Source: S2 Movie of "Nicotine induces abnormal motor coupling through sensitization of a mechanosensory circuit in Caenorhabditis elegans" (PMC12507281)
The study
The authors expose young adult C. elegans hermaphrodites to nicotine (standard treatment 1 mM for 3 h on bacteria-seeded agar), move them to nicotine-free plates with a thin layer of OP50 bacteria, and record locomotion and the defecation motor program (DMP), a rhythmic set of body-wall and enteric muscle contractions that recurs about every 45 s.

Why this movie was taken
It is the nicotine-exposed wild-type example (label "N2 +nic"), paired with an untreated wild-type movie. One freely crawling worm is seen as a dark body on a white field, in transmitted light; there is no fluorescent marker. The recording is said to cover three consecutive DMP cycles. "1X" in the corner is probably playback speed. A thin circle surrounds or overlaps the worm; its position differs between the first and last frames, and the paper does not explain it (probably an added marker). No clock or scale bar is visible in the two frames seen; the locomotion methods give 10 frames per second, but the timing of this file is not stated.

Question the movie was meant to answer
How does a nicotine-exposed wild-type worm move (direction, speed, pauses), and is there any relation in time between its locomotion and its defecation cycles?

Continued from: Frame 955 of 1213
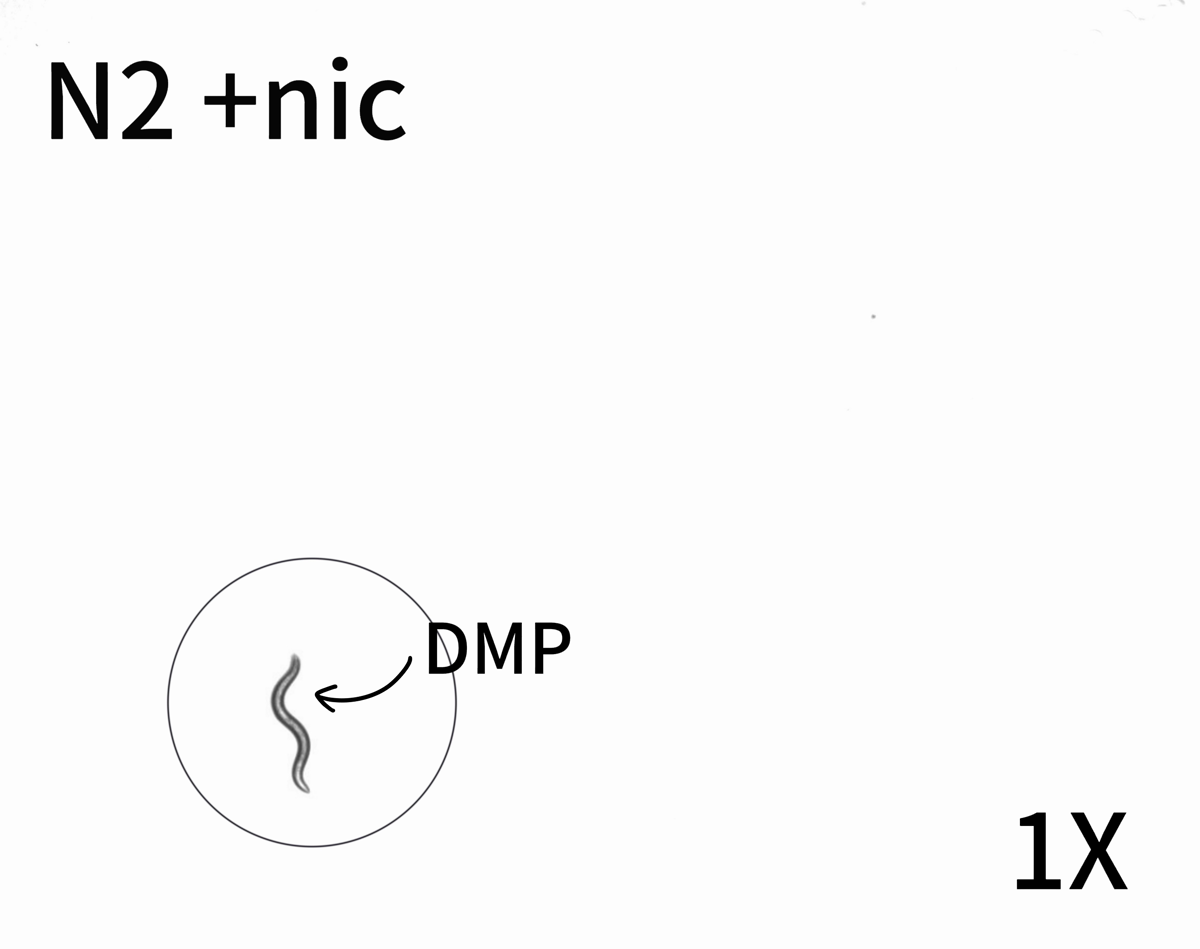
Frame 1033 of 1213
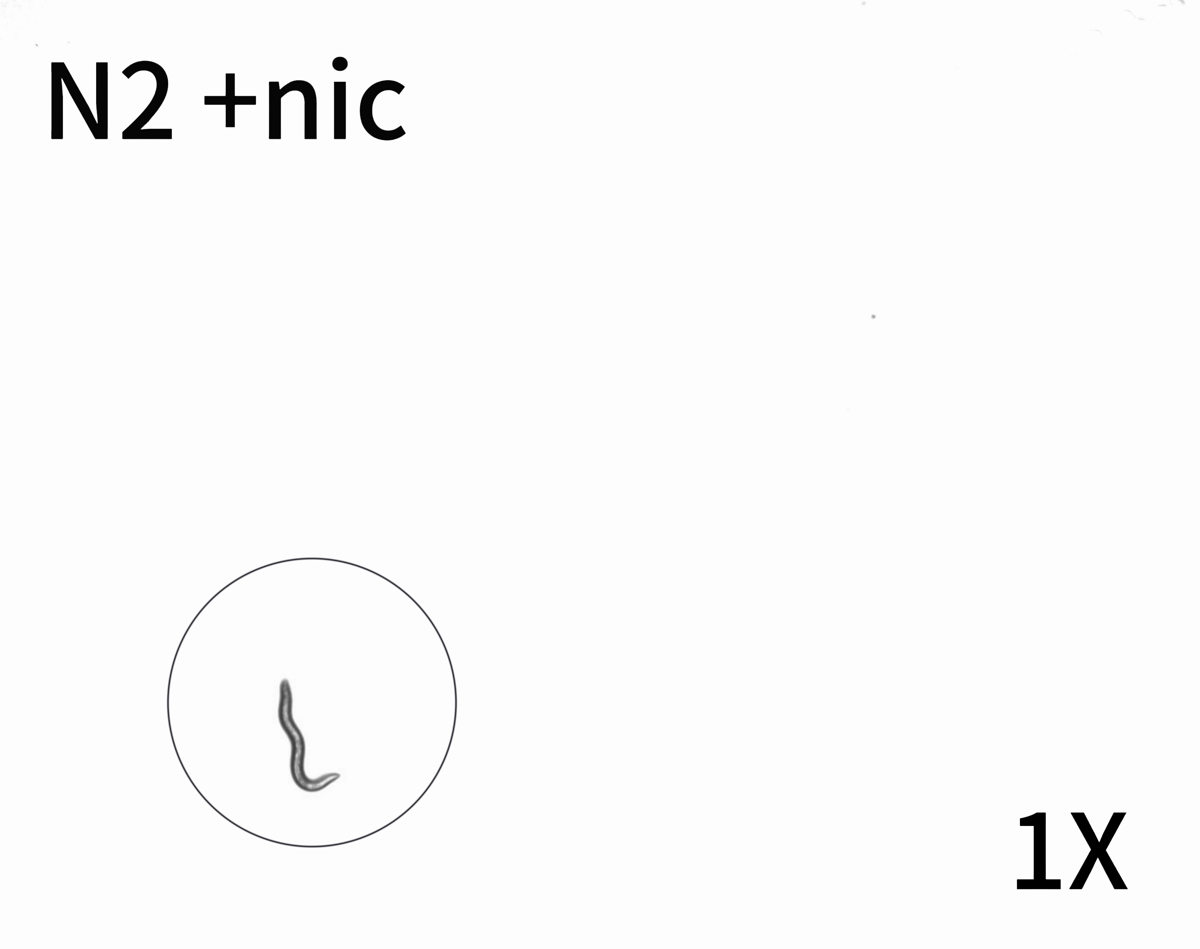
The third DMP has again shortened the worm and brought its forward travel almost to a halt, as the coupling predicted. The body loses about 10% of its length, and speed falls steadily from about 0.2 body lengths per second to nearly zero by frame 1000. The worm has gained only about a fifth of a length toward its head. This time the stop is a drawn-out slowing: unlike the first two cycles, backing has not begun by now, about 2.6 s after the mark. The contraction and loss of forward drive therefore recur each time, while the delay to any reversal varies.

The mid-body bends have become shallower, while the pale head has curled into a deep bend. Body wall muscle there is contracting strongly on one side, so head and neck remain active while travel stops; steering or local search is a guess. The shortening is a posterior contraction at least, but a distinct anterior contraction and the expulsion are not visible. One worm cannot show whether nicotine changed the link.

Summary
After nicotine exposure, the worm ran the same behavioural cycle three times in step with its gut clock. The movie alternates real-time, twofold-magnified stretches around each DMP with tenfold-speed stretches between them. Counting both, and assuming playback at 30 frames per second, the marks at frames 136, 550 and 955 are about 44 and 49 s apart, close to the normal 45 s. Before each mark the worm crawled forward, pale head first, at about 0.2 body lengths per second. After each mark the body shortened by about 9-11%, consistent with the posterior contraction that intestinal calcium normally triggers, and forward travel fell to zero. Backing then began near frames 187, 600 and 1050, about 1.7, 1.7 and 3 s after the marks, and lasted roughly 26, 18 and 15 s. The first reversal ended in an omega-like turn (about 400-409) and the second in a sharp head swing (about 775-784). Each was followed by a forward run, and the last reversal also gave way to forward crawling before the file ended. Body wall muscle kept strong alternating bends, with no sign of paralysis. A separate anterior contraction and expulsion were not resolved.

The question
The movie answers it for this worm. Locomotion and defecation are clearly related in time: forward crawling before the DMP, slowing to a stop during the contraction, then long backing, reorientation and a new forward run, in all three cycles. Other work on untreated worms finds a short rise in backing between the two body contractions, in about half of cycles, and more forward movement after expulsion (PMC4657007). Here backing outlasted that window by many seconds every time. In the paired untreated wild-type movie the worm also slows around its marked DMPs but resumes forward travel without sustained backing, and the nicotine-exposed *acr-16* movie likewise shows no sustained backing in its real-time stretches. Nicotine may therefore turn a brief pause into a full reversal, perhaps through the ACR-16 receptor, but these are single animals. Head identity is probable, from the pale end that leads every long run.

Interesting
First, the gut clock kept near-normal time while the behaviour after the DMP was prolonged. Nicotine may act downstream of the intestinal pacemaker, on how the locomotor circuit responds to it. Confidence is moderate for the timing and low for the site. Image intestinal calcium together with AVA and AVB in treated and untreated worms.

Second, the delay from mark to backing was about 1.7 s twice and 3 s once, although shortening was similar. The contraction may not trigger the reversal directly; a variable neural decision may lie between. Confidence is low, with three cycles. In other work, posterior contraction and backing are genetically separable (PMC4657007); repeat the nicotine test in *pbo-4* worms, which lack the proton signal for that contraction.

Third, the tail hooked deeply in the long reversals, and the head curled strongly as the third advance stopped (1033). Nicotine might leave muscle or motor neurons bending more strongly, or these may be ordinary features of long reversals. The bends are clear; the cause is a guess. Compare bend amplitude during reversals of equal length in treated and untreated worms.

